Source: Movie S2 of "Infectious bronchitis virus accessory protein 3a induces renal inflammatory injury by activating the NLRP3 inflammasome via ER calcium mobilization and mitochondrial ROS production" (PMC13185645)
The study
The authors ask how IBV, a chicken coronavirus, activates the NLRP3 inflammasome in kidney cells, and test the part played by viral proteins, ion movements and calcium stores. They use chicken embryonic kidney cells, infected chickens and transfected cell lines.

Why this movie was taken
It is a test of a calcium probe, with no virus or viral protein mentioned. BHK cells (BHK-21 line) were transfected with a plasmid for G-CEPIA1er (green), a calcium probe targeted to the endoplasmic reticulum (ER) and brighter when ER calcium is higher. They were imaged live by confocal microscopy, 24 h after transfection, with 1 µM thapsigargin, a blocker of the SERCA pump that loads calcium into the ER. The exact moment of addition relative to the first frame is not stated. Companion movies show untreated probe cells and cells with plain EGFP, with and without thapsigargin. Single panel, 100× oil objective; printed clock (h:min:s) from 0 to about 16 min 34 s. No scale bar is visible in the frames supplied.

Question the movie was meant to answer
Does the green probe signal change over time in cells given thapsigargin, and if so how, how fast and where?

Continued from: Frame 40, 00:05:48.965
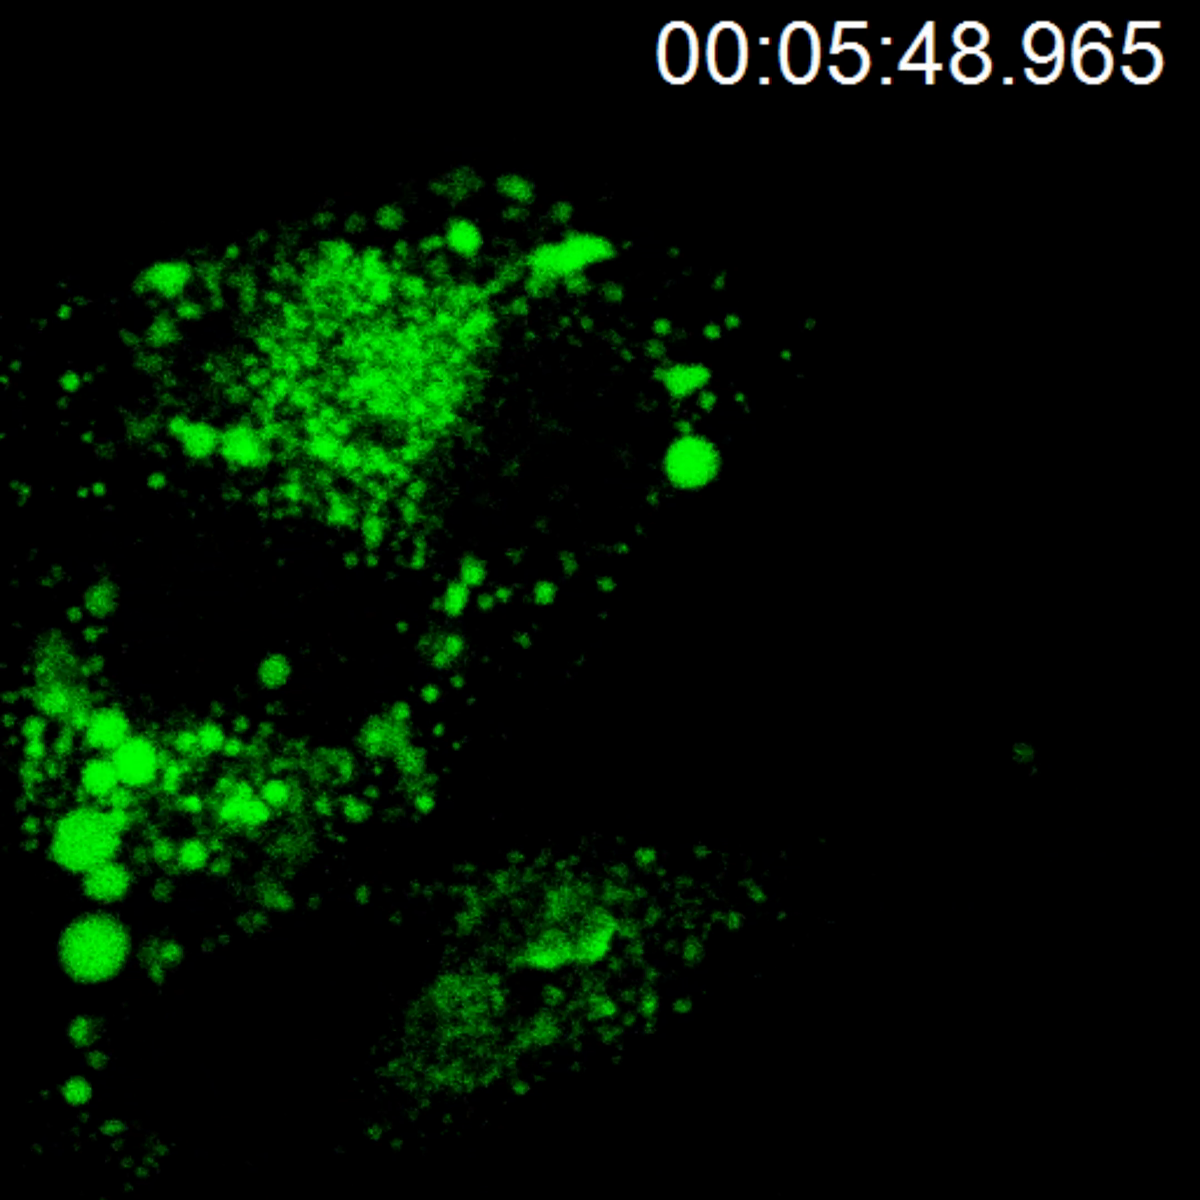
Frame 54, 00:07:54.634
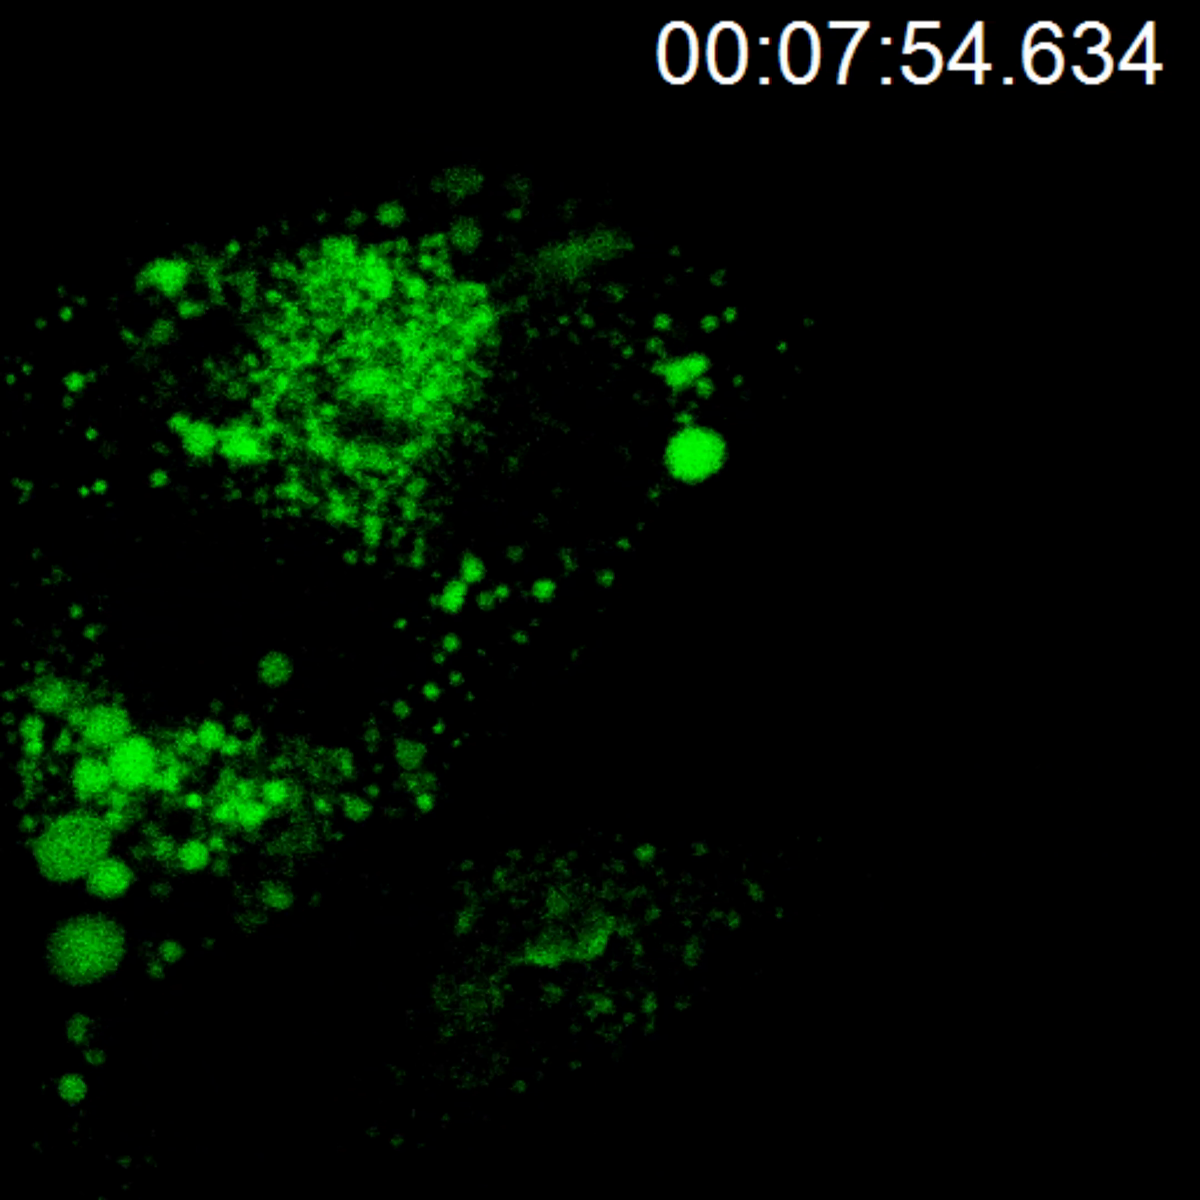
The ER's surviving bright compartments are now losing signal one by one. An elongated piece of ER on the top cell's outer flank stays saturated until about 6 min 34 s, then fades to a faint patch within roughly 80 s, along with the strand reaching toward the perinuclear core and several nearby vesicles. It keeps its outline, so swelling and dilution do not explain this. Uniform bleaching does not either, because the neighbouring core barely changes over those 80 s. These pieces may have lost remaining calcium together, or that edge may have left focus.

Vesicle swelling has nearly stopped. The middle cell's isolated sphere no longer widens after about 6 min, and its large neighbour and the sphere on the top cell's nuclear rim change by only about a twentieth. Osmotic uptake may have reached balance, or the membrane may have run out of slack. The middle cell's pair turn evenly grainy without growing, so dilution cannot explain their dimming here, whereas the rim sphere stays near saturation; calcium or probe content probably differs between vesicles.

The lowest cell dims gradually throughout, and the lone cell becomes undetectable by about 6 min 34 s, though focus drift may contribute to both.

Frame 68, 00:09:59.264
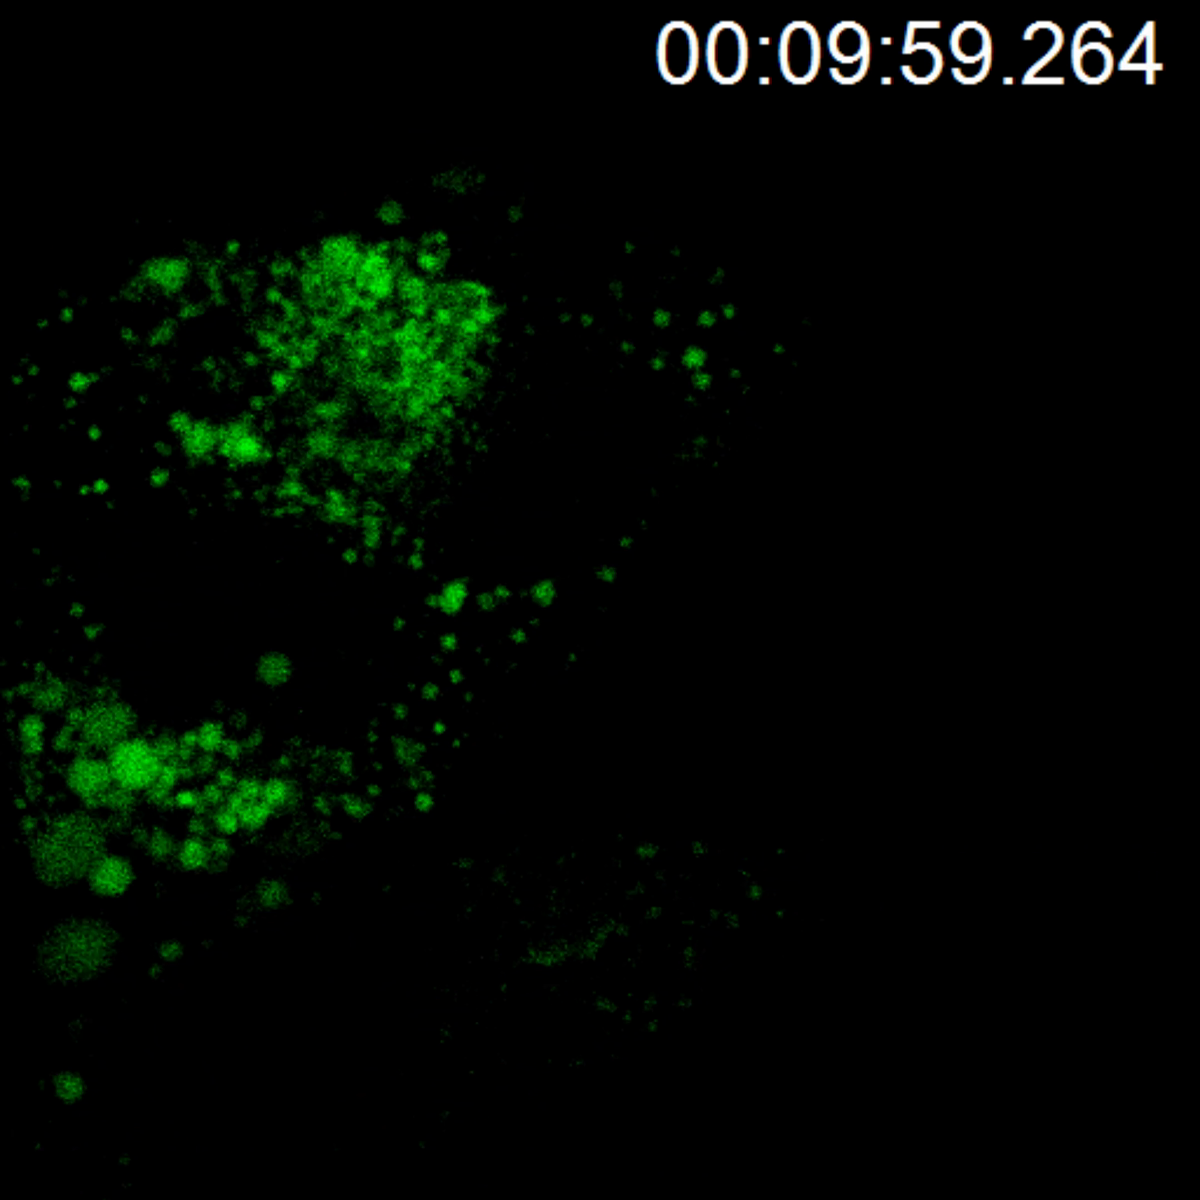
The largest vesicle on the top cell's nuclear rim fails abruptly. It stays near saturation until about 8 min 39 s, turns grainy by 9 min 15 s at nearly full size, then is a faint ragged patch by 9 min 42 s. It loses its round outline and dims unevenly across its width rather than fading as a disc. The swollen membrane may have burst: probe spilled into the low-calcium cytosol would go dark and disperse. Reconnecting with drained ER could look similar. An irregular body just above it fades slightly earlier and is gone by the same time, so that patch of the rim, or just the sphere, may have tilted out of the plane. Small beads right beside it persist, which makes general focus drift unlikely, and bleaching is too gradual.

The middle cell's two largest spheres dim markedly without widening. Dilution by swelling therefore cannot explain this loss either; continued calcium leak or bleaching fits better. A nearby smaller sphere stays bright, so vesicles still differ.

The top cell's perinuclear ER thins slowly, mostly along its lower edge, and the lowest cell fades to scattered specks, so its remaining calcium can no longer be judged.

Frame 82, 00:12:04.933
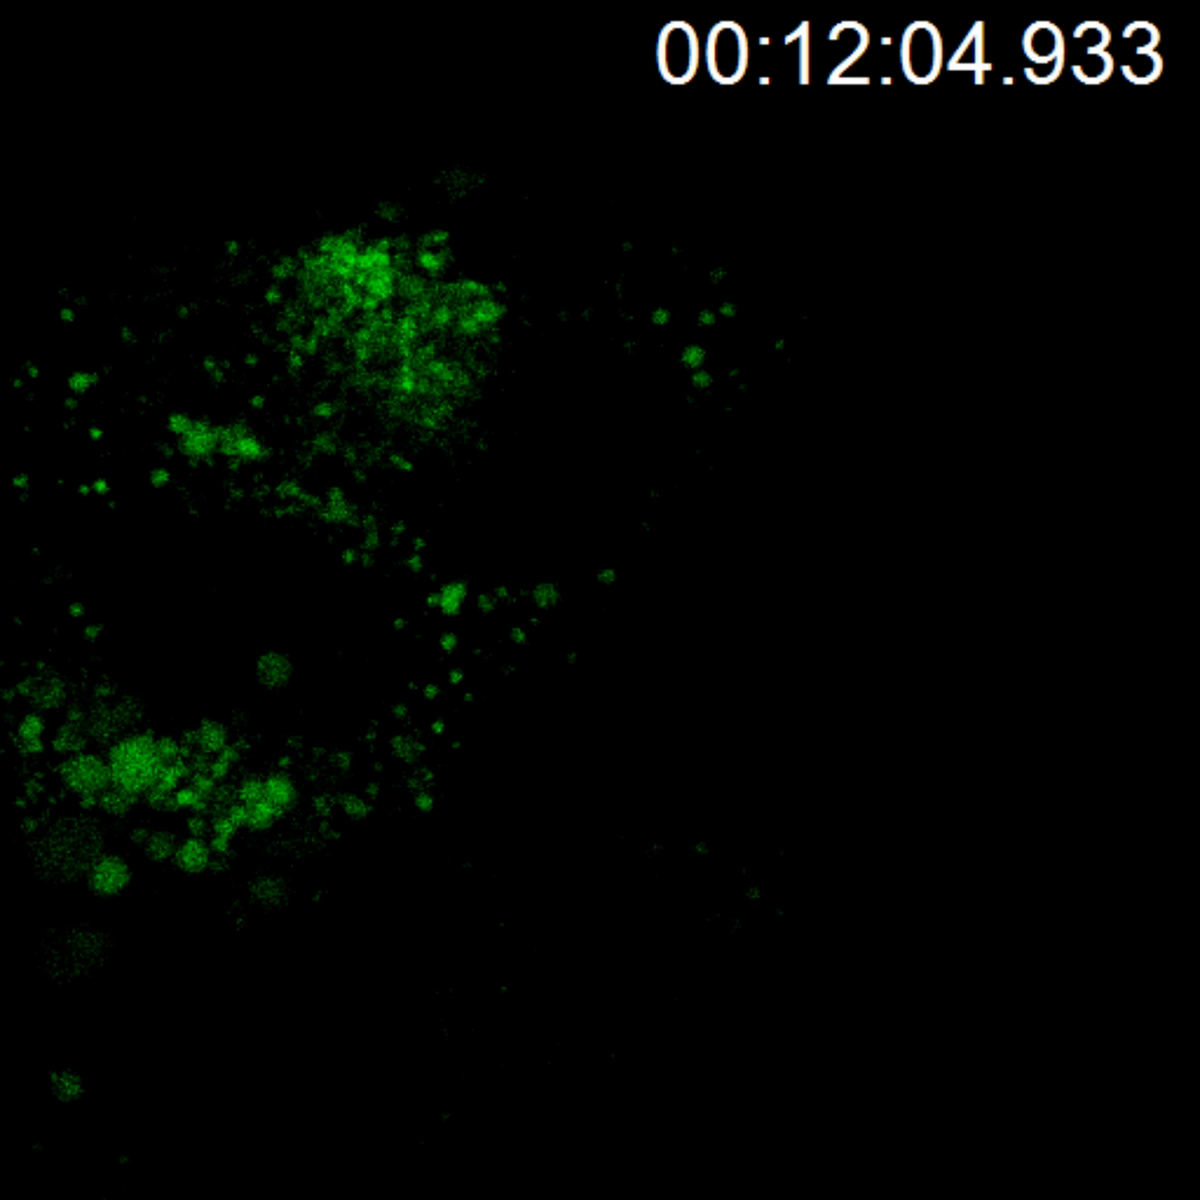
The stores continue to run down, and the most swollen ER compartments are now the ones going dark. The middle cell's two largest spheres, and another large one beside its nucleus, fade to faint discs without widening, so their swelling has ended. Their gradual fading differs from the rim sphere's abrupt failure, so bursting is not needed; calcium leak fits, with bleaching possibly contributing.

Smaller bodies nearby keep much of their signal, and a few widen slightly. If every vesicle leaked equally per area of membrane, small ones should empty first, so the reverse suggests that swollen vesicles are leakier, perhaps because they are stretched, or carry less concentrated probe.

The top cell's perinuclear ER retreats to a grainy core, with little left along its outer flank. The lowest cell nearly vanishes between about 10 min 18 s and 10 min 45 s. The top core also dims then, so focus drift may contribute, although beads between cells persist in place.

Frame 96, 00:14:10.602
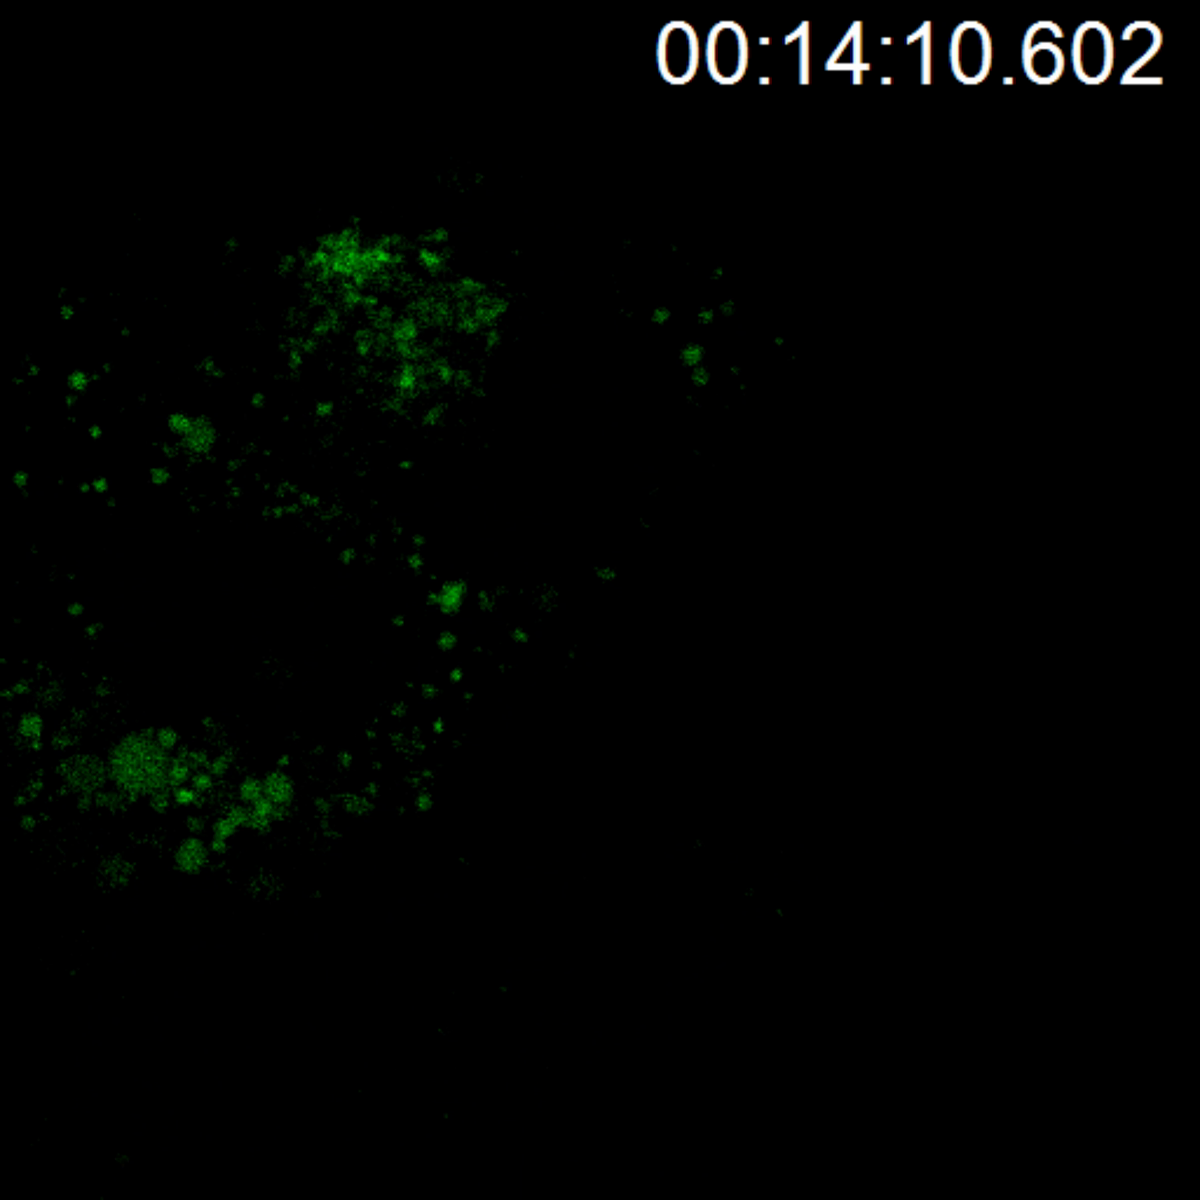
The probe signal is running out, and the ER now behaves as separate compartments that lose it independently. Between the top cell and the middle nucleus, one of two adjoining bodies fades almost completely by about 13 min, while its partner persists as a grainy, rounder sphere. A shared lumen should let calcium and probe equalise, so these bodies were probably already sealed off from each other, supporting fragmentation.

A sphere below the middle cell loses most of its signal over these two minutes, fading gradually rather than failing suddenly like the earlier rim sphere. The sphere over the middle cell's nucleus does the same without shrinking, until it is barely detectable. Leak or bleaching would produce both, so rupture is not needed. The middle cell's biggest remaining vesicle widens slightly yet outlasts these smaller spheres, which weakens my idea that larger vesicles are leakier.

The top cell's perinuclear ER thins to sparse grains. Many small beads hold position and lose only about a third of their signal, so general focus drift is unlikely to explain most of this decline.

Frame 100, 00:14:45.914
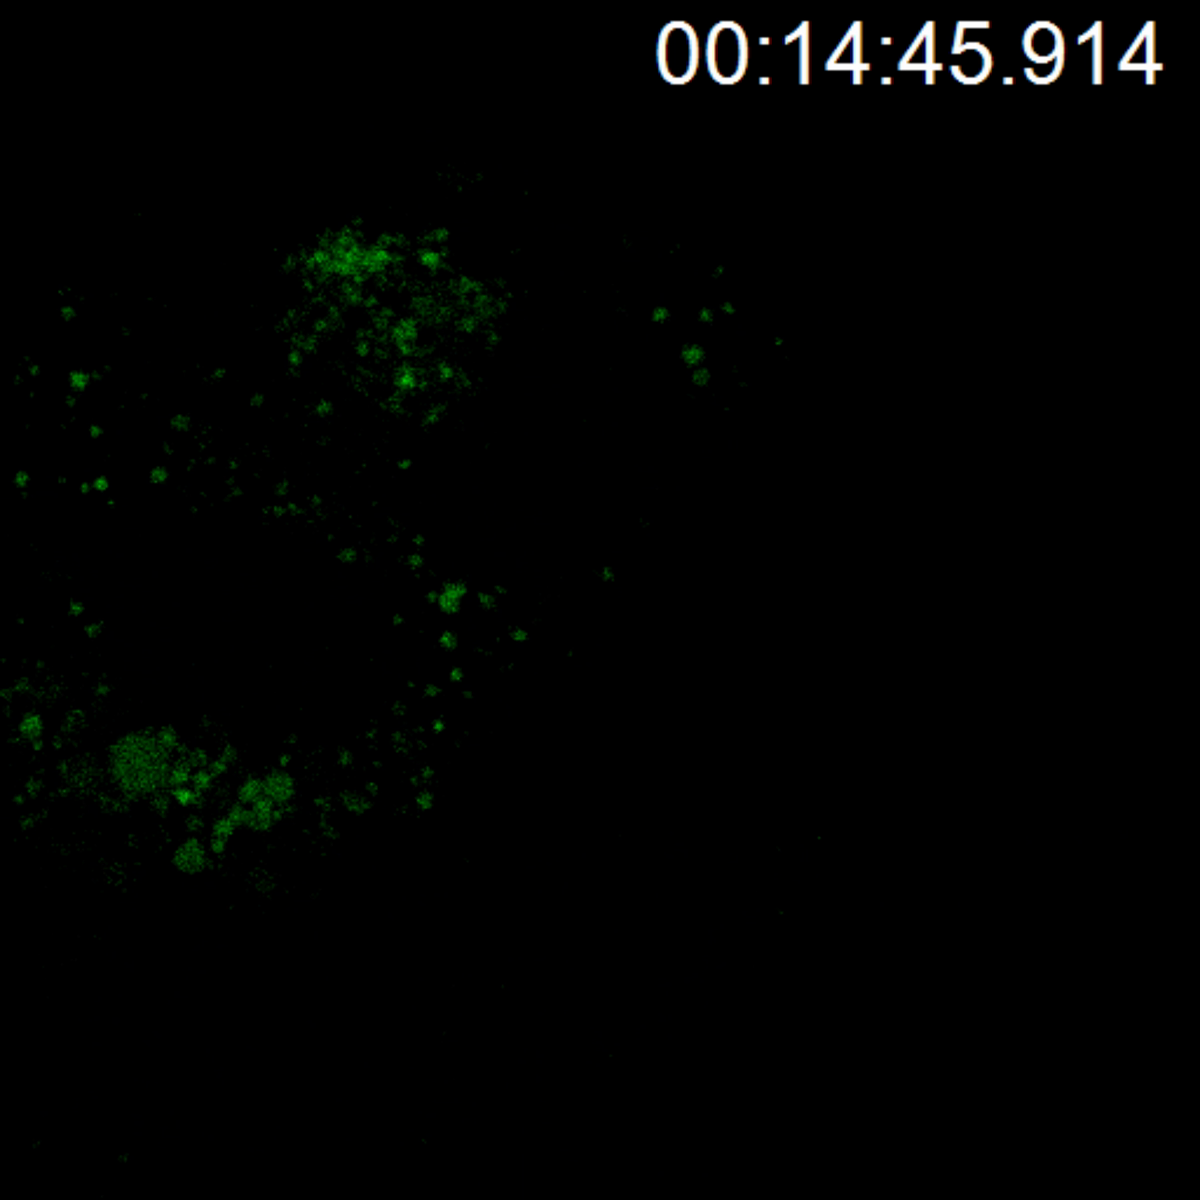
The last swollen ER compartments keep losing signal one at a time while most small beads lose little. Between the top cell and the middle nucleus, the rounder sphere that outlasted its partner turns ragged over about 18 s and is gone by 14 min 46 s. The small bead touching it holds its signal longer, then dims too. The bead does not brighten as the sphere fades, so the sphere's probe and calcium probably did not pass into it. The lag fits separate lumens, or a narrow neck equalising slowly. The fade is slower than the rim sphere's sudden failure but much faster than the general decline, so a leak through damaged membrane is possible. Beads close by barely change, and beads across the cells lose only about a seventh, which argues against bleaching for this pair, though it could have left the focal plane.

In the middle cell, the largest vesicle dims by about a fifth without widening, while the faint discs around it nearly disappear. The top cell's perinuclear ER loses about a quarter of its remaining signal, so the slow general decline continues.

